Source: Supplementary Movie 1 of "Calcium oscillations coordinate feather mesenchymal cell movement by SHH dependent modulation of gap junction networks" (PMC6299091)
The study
The authors culture embryonic chicken dorsal skin and use live imaging, channel blockers and other tools to study calcium and ion channels in the epithelium and mesenchyme of growing feather buds.

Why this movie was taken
It tests how a stage H&H 31 bud responds to a high-potassium (KCl) solution, which depolarises cell membranes. Skin infected with the RCAS-GCaMP6s-2A-mCherry virus was cut into a strip one bud wide and laid on its side under a confocal microscope with bath perfusion (solution exchange takes up to about 2 min). Left: GCaMP6s (green, brighter when calcium rises) and mCherry (red, reference for expression level). Right: the same view as a pseudocolour GCaMP6s/mCherry ratio; blue is low and warmer colours are higher, but no colour bar is shown. Infection can be uneven. The KCl start time and the anterior and posterior sides are not marked. Clock, read as h:min:s, runs from 0 to about 7 min. Scale bar 50 µm.

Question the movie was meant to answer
Does calcium change in the bud when KCl is applied, and if so where and when?

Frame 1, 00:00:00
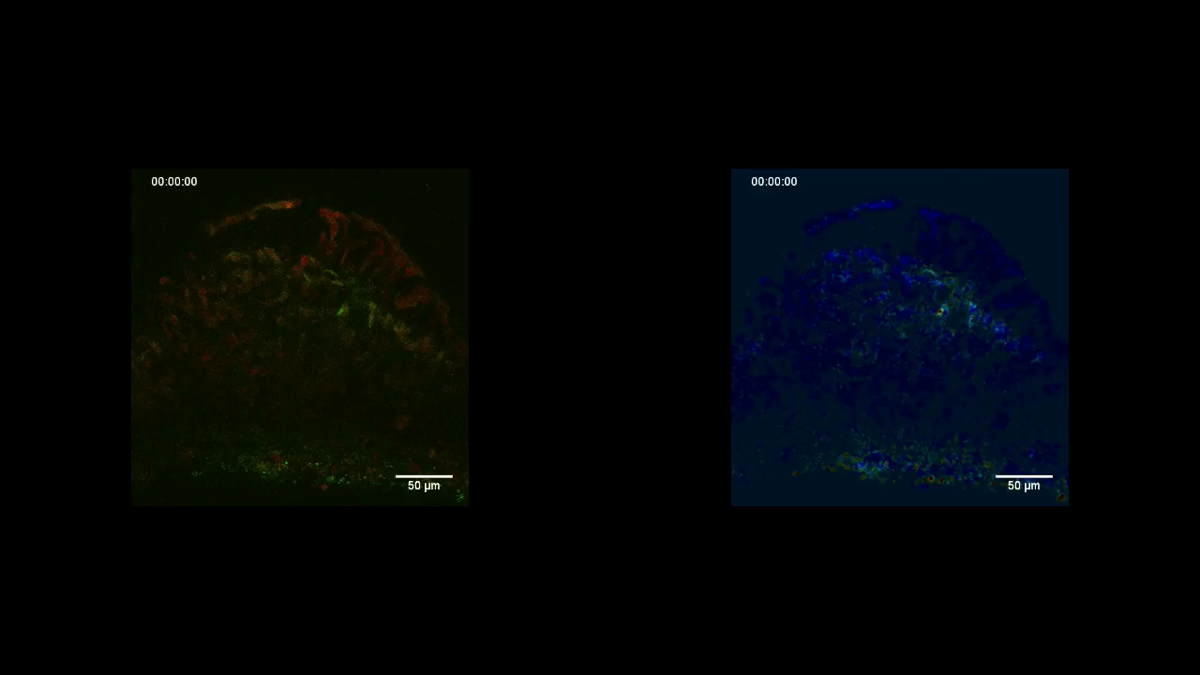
The feather bud is a dome of epithelium over a core of packed mesenchymal cells, here seen side-on, and the two layers signal to each other as the bud elongates. Its cells normally hold cytosolic calcium very low by pumping it out or into the ER, so opening channels in the plasma membrane or ER can raise it within seconds. High KCl collapses the potassium gradient that keeps the membrane negative inside. If bud cells carry working voltage-gated calcium channels, depolarisation should open them and let calcium in; cells without them should respond little, unless neighbours pass a signal on, for example through gap junctions.

At the start the mCherry-marked epithelium has a low GCaMP6s/mCherry ratio, but the mesenchyme is not uniformly at rest. A broad group of cells on one shoulder, running from near the apex down the flank under the epithelium and more weakly into the adjoining core, has a raised ratio, and one spot is much higher. No stimulus is labelled on this frame. The cells may be spontaneously active, or still recovering from mounting, the start of perfusion or the first laser exposure; one frame cannot separate these. The speckled high ratios along the base are less trustworthy, because dim mCherry makes the ratio noisy. Gaps in the epithelial label probably reflect patchy infection, so a silent area there need not mean unresponsive cells.

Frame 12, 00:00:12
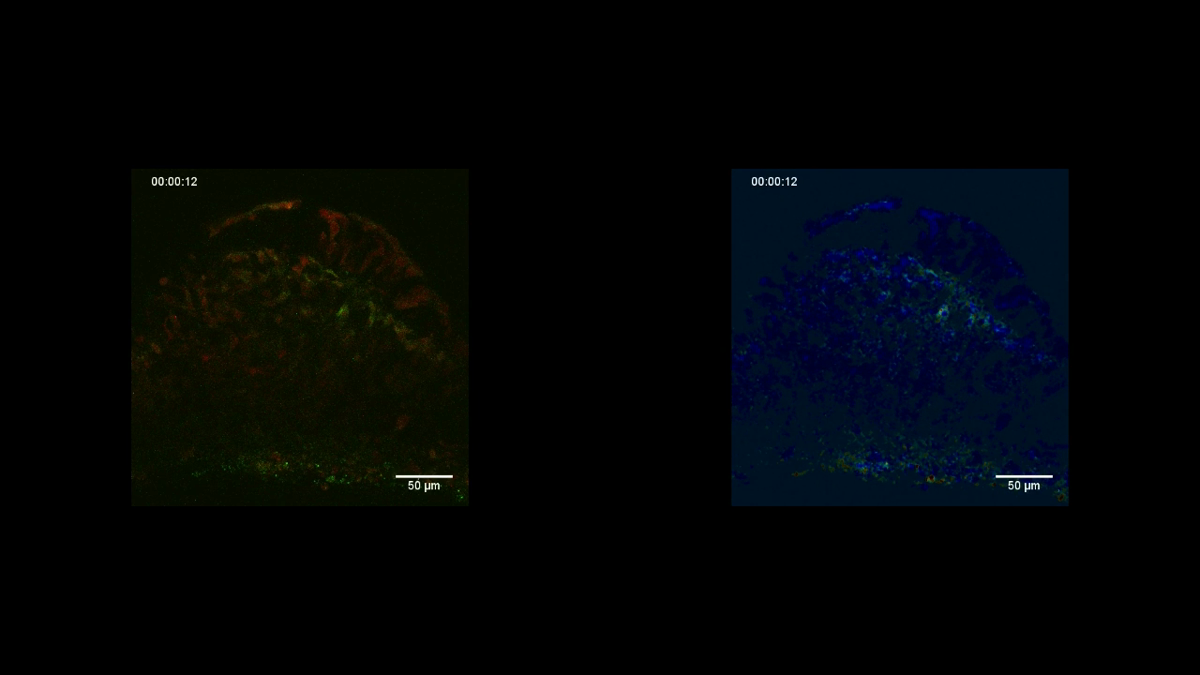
The shoulder mesenchyme keeps its raised calcium over these 12 seconds while the epithelium keeps its low GCaMP6s/mCherry ratio. No KCl is marked on the clock, so this is probably still the unstimulated bud and the quiet epithelium says nothing about its sensitivity.

The elevation does not spread into neighbouring cells. So if these cells are coupled by gap junctions, no wave is visibly crossing them now. The hottest spot stays high from scan to scan, and the small differences between scans are no larger than its flicker, so no cell has clearly begun to recover. GCaMP6s releases calcium within seconds, so a level held this steady needs calcium entry or release to keep pace with pumping. That fits sustained activity or a slow recovery better than one brief spike, though a lasting difference in resting calcium or reporter ratio remains possible.

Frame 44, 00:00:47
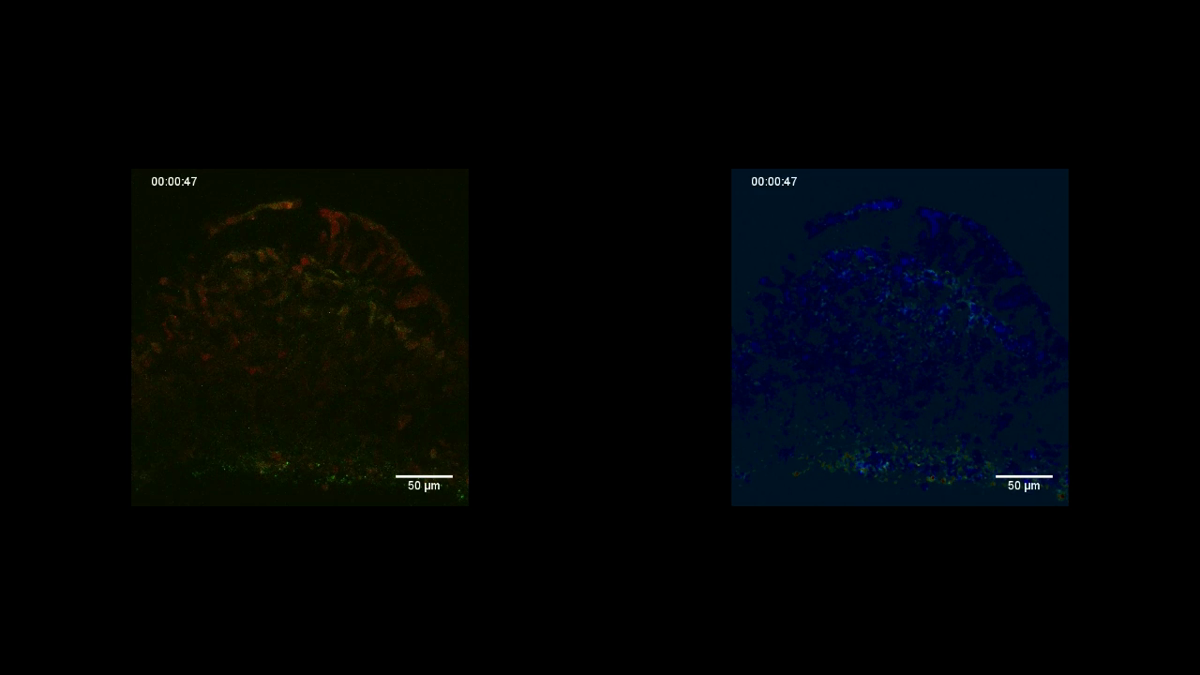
The shoulder mesenchyme is bringing its calcium back down, with no KCl marked on the clock. The hottest spot begins to fall at about 15 seconds and has lost roughly half its GCaMP6s/mCherry ratio by 47. The surrounding group declines with it, slowly at first and about twice as fast after 40 seconds, and has lost about a quarter. The weaker elevations in the adjoining core, beneath the apex and along the lower flank fall over the same period, so this is a shared recovery rather than the end of one cell's transient.

GCaMP6s dims in these cells while their mCherry and position hold steady, which argues against drift out of focus. A fall this large also makes a fixed difference in reporter ratio unlikely. GCaMP6s typically releases calcium within a second or two, so a decline over tens of seconds probably reflects waning calcium entry or release while pumps return calcium to the ER or outside. With no travelling front, the cells may share an input, be coupled, or be recovering together from a disturbance such as mounting or the start of imaging; this does not show which.

The epithelium stays low.

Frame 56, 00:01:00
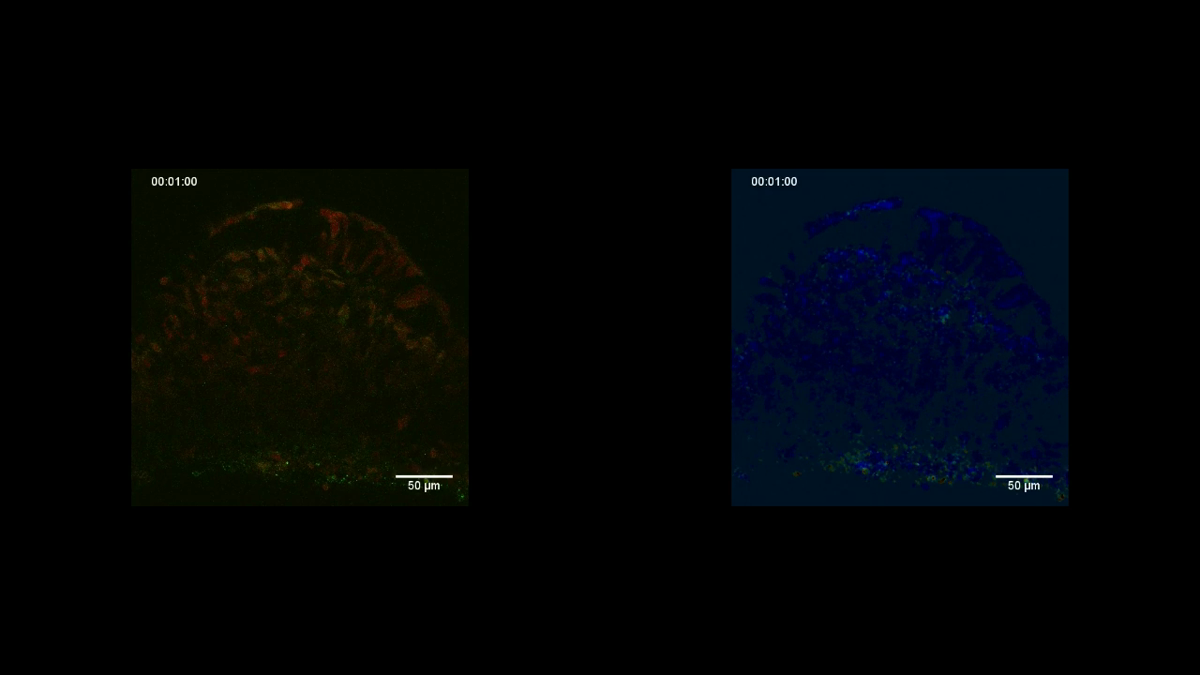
The shoulder mesenchyme has almost finished returning to resting calcium. The GCaMP6s/mCherry ratio keeps falling from 47 to 60 seconds, and the raised band beneath the epithelium breaks up into scattered weak points. These cells still show mCherry, so they have not simply left the focal plane, and their pumps have probably caught up as calcium entry or release waned.

The exception is one cell or small cluster slightly deeper in the same flank, at or next to the spot that was hottest at the start. Its ratio stops falling at about 47 seconds and holds level to 60 while its neighbours decline, and its GCaMP6s stands at about twice that of its surroundings. Cells here can therefore hold calcium individually, so they are not tightly locked together even though they recover over a similar period.

Neither the epithelium nor the wider mesenchyme rises, and no KCl is marked yet.

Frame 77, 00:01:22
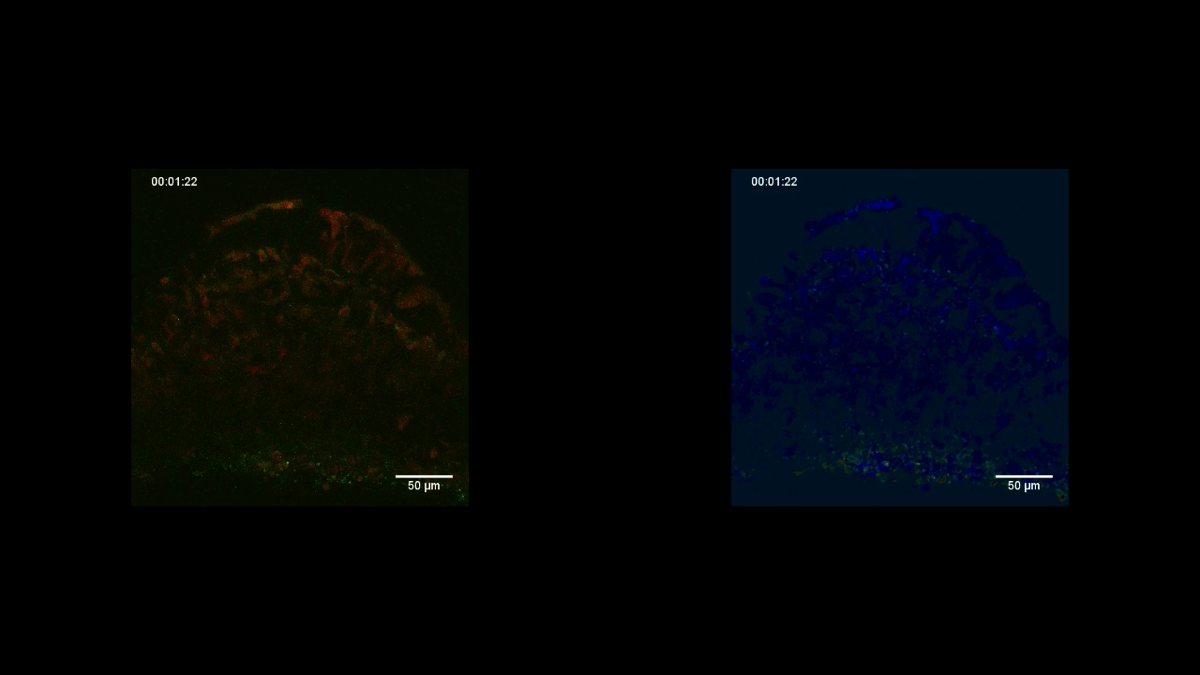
The last clearly raised mesenchymal cell, or small cluster, on the flank now returns to resting calcium, leaving the bud quiet. Its GCaMP6s/mCherry ratio stays high from 60 to 66 seconds, weakens by 69 to 72 and is near its neighbours' level by 75. Its signal recurs in the same place over several frames and briefly outlines an elongated shape, as expected for a real cellular calcium elevation.

This cell recovers later than the surrounding group, so each cell's own balance of calcium entry, release and pumping probably sets its duration, even if a shared input or disturbance started the activity. Its final decline takes roughly ten seconds, slow enough to suggest waning calcium supply as well as clearance.

Neither the epithelium nor the wider mesenchyme rises by 82 seconds. No KCl is marked on the clock, so this silence is a resting state and says nothing about sensitivity to depolarisation.

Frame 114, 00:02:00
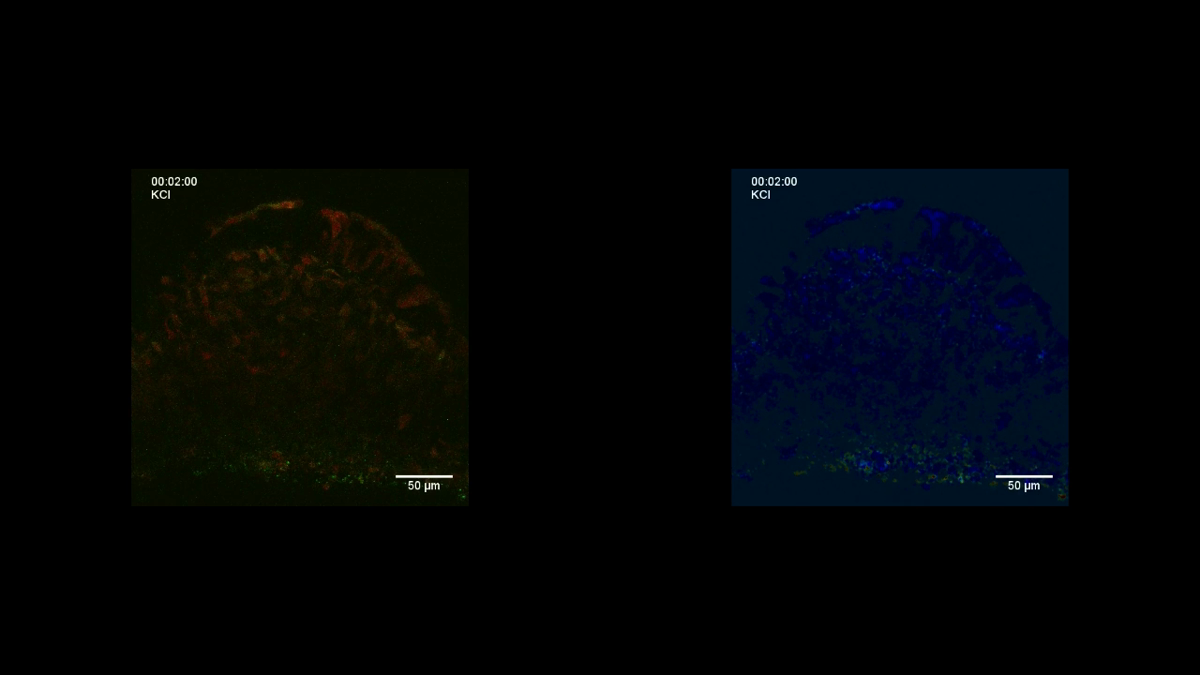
The bud stays at resting calcium from 82 to 120 seconds, and this quiet now serves as its baseline. The KCl label first appears at 2:00, so the shoulder activity that had faded by 75 seconds arose without the marked stimulus. It was already present in the first scan and only declined, so it could be spontaneous mesenchymal signalling, or recovery from mounting, the start of perfusion or the onset of imaging.

Neither the epithelium nor the mesenchyme shows a sustained rise in GCaMP6s/mCherry ratio. Scattered points beneath the apical epithelium and on the flanks come and go between frames, so they cannot be separated from noise, and the shoulder cells that recovered do not clearly fire again.

If the label marks the perfusion switch, potassium around the cells may take up to two minutes to reach its full level. Depolarisation has probably barely begun, so the lack of response at 2:00 says nothing yet about voltage-gated calcium entry.

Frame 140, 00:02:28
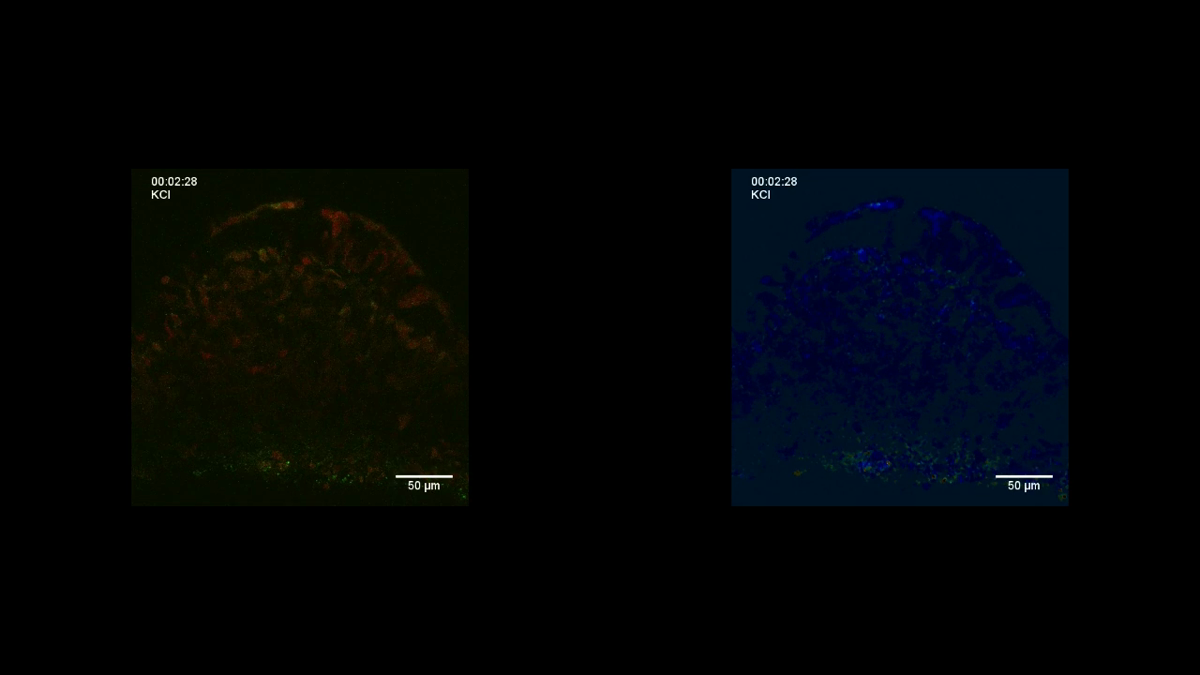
The clearest event in this interval is a single-cell calcium transient in the epithelium, not a response of the bud to KCl. A slim cell standing upright in the layer over the shoulder, just above the epithelial-mesenchymal boundary, begins to rise at 2:03, reaches about 15 times its resting GCaMP6s at 2:06 and is nearly back to baseline by 2:12, while its mCherry barely changes. So epithelial cells here can raise calcium strongly and clear it within seconds. The flash comes within seconds of the KCl label, its neighbours do not follow, and it is far faster than bath exchange, so it is probably spontaneous.

The epithelium as a whole and the mesenchyme keep their low GCaMP6s/mCherry ratio 28 seconds after the label appears, with no wave or synchronous rise. A mesenchymal cell or small cluster deeper in the core is slightly raised from about 2:12 to 2:22 and near baseline at 2:28, when another faint point appears closer to the flank; these are weak and close to noise.

Potassium is probably still building up around the cells, and their membranes may not yet be depolarised enough to open voltage-gated calcium channels. Because solution exchange can take two minutes, this delay does not show insensitivity.

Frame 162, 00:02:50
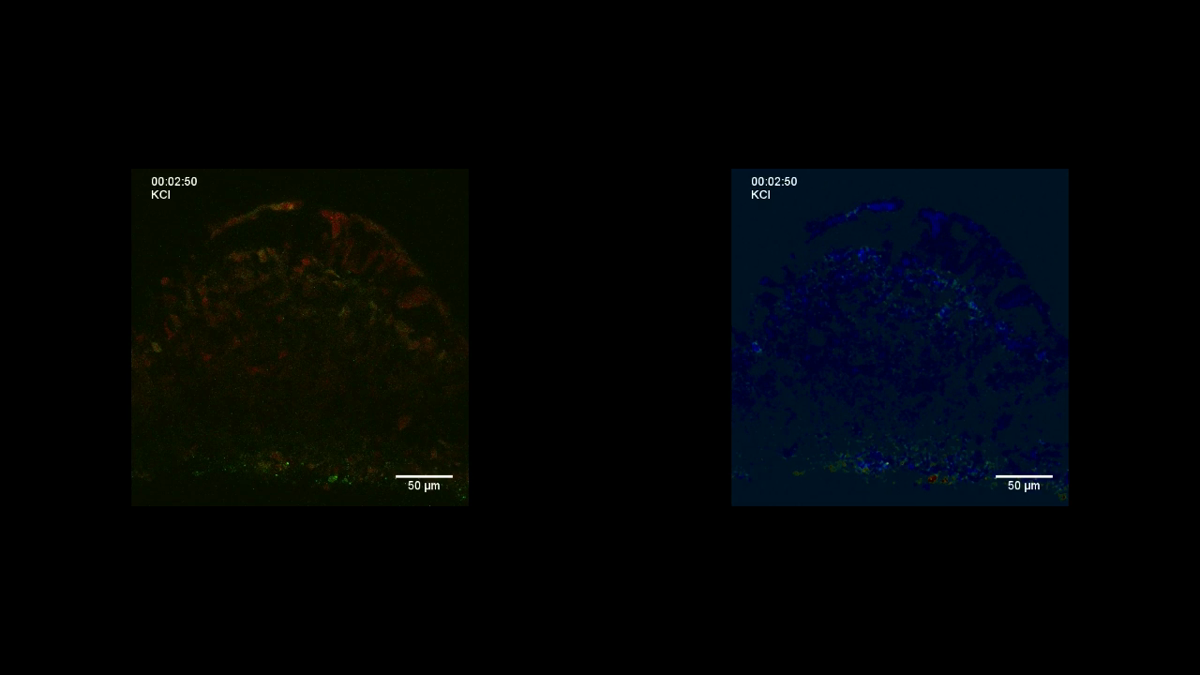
The mesenchyme just beneath the epithelium is probably starting to respond to KCl. From 2:38 to 2:50 the GCaMP6s/mCherry ratio rises in more and more small points, which by 2:50 form a loose band along one shoulder of the core, with a weaker rise beneath the apex. Several cells rising over a similar period, about 50 seconds after the label appears, fits potassium building up and depolarisation opening voltage-gated calcium channels. The rise is still small, so spontaneous activity remains possible.

On the opposite flank, one cell stays raised from 2:34 to 2:50 while its neighbours remain low, so cells differ in threshold or are still firing independently. One spot in the apical epithelium is high at 2:44 and weaker by 2:50, probably a brief local transient.

The rest of the labelled epithelium stays low although it faces the bath. Slow potassium delivery alone therefore does not easily explain the pattern; the subepithelial mesenchyme may carry more voltage-gated channels.

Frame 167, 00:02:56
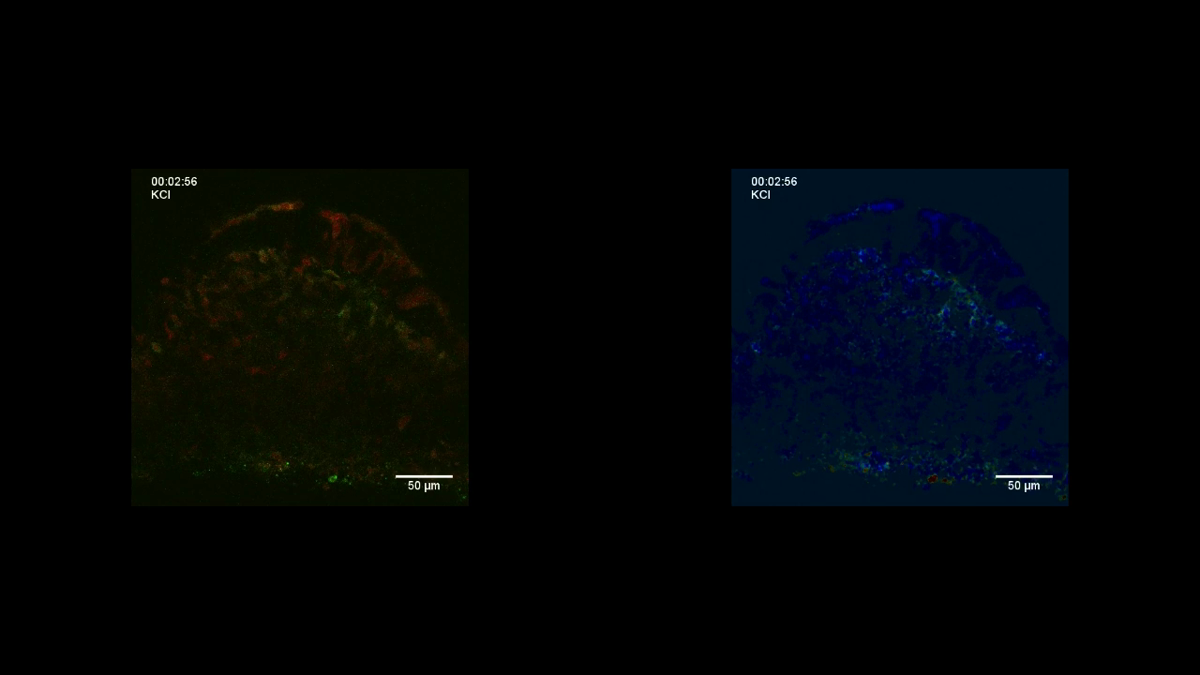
The bud mesenchyme is now clearly raising its calcium, which makes a real KCl response more likely than the scattered single-cell firing seen before. From 2:50 to 2:56 the shoulder's GCaMP6s/mCherry ratio climbs from about 1.3 to 1.7 times its level before KCl, and its separate points merge into a nearly continuous band beneath the epithelium with a branch reaching deeper. GCaMP6s itself brightens there, so the higher ratio is not just loss of mCherry. The same cells keep climbing, as expected if potassium is still building up and depolarisation is opening more voltage-gated calcium channels; release from the ER could add to it.

The lower flank, the adjoining core and the mesenchyme beneath the apex rise in step with the shoulder, only less strongly, the last to about 1.5 times its earlier level. No travelling front is evident. A simultaneous start with unequal size suggests a stimulus that reaches these cells together, with more calcium channels, or stronger drive, in the shoulder. Uneven potassium delivery could still favour one side. The labelled epithelium stays low.

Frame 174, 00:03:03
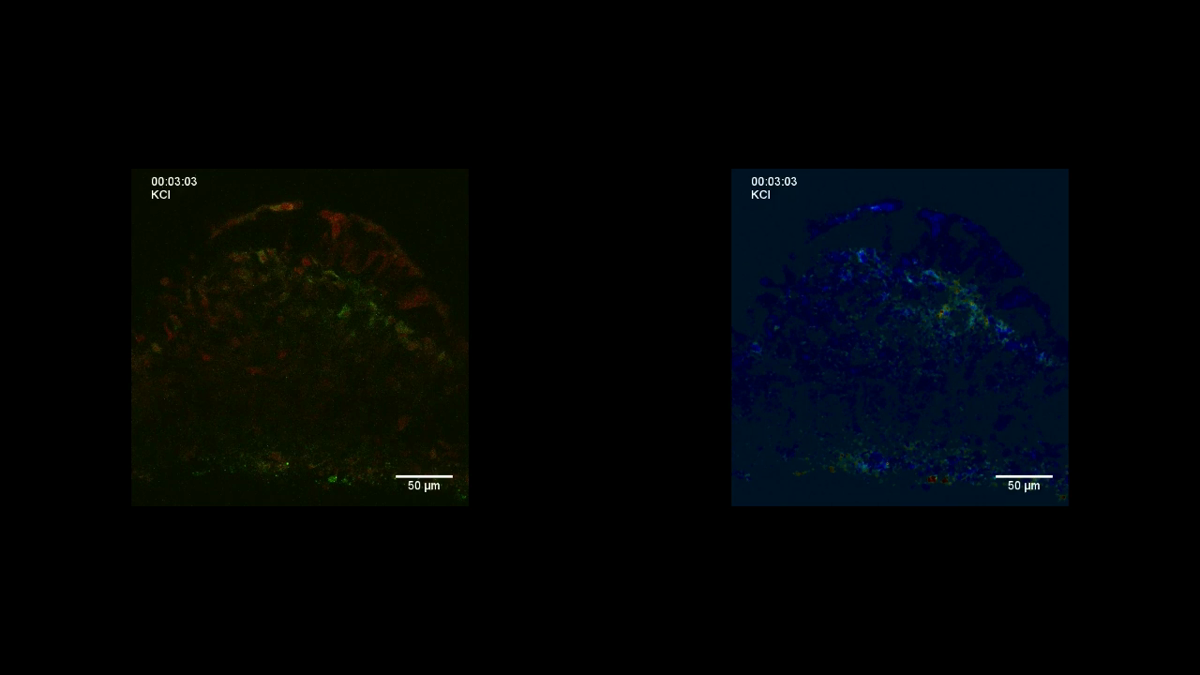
The mesenchyme is still loading with calcium across the whole responding region, which strengthens the case for a KCl response. From 2:56 to 3:03 the shoulder's GCaMP6s/mCherry ratio climbs from about 1.7 to 2.1 times its level before KCl, while GCaMP6s itself brightens. This is the steepest part of the rise.

GCaMP6s responds within about a second, so this climb over tens of seconds reflects the cells' calcium supply rather than sensor lag. Calcium entry, perhaps with ER release, is outpacing the pumps, probably as potassium builds up and depolarisation deepens. No raised area of the shoulder clearly recovers, so any voltage-gated channels involved are probably not inactivating quickly.

The lower flank, the adjoining core and the mesenchyme beneath the apex keep rising in step with the shoulder, each to roughly 1.6 to 1.9 times its earlier level. Fainter regions become visible later mainly because their rise is smaller, so this does not look like later recruitment or a signal spreading outward. Dim mCherry makes the deepest points uncertain. The labelled epithelium stays low.

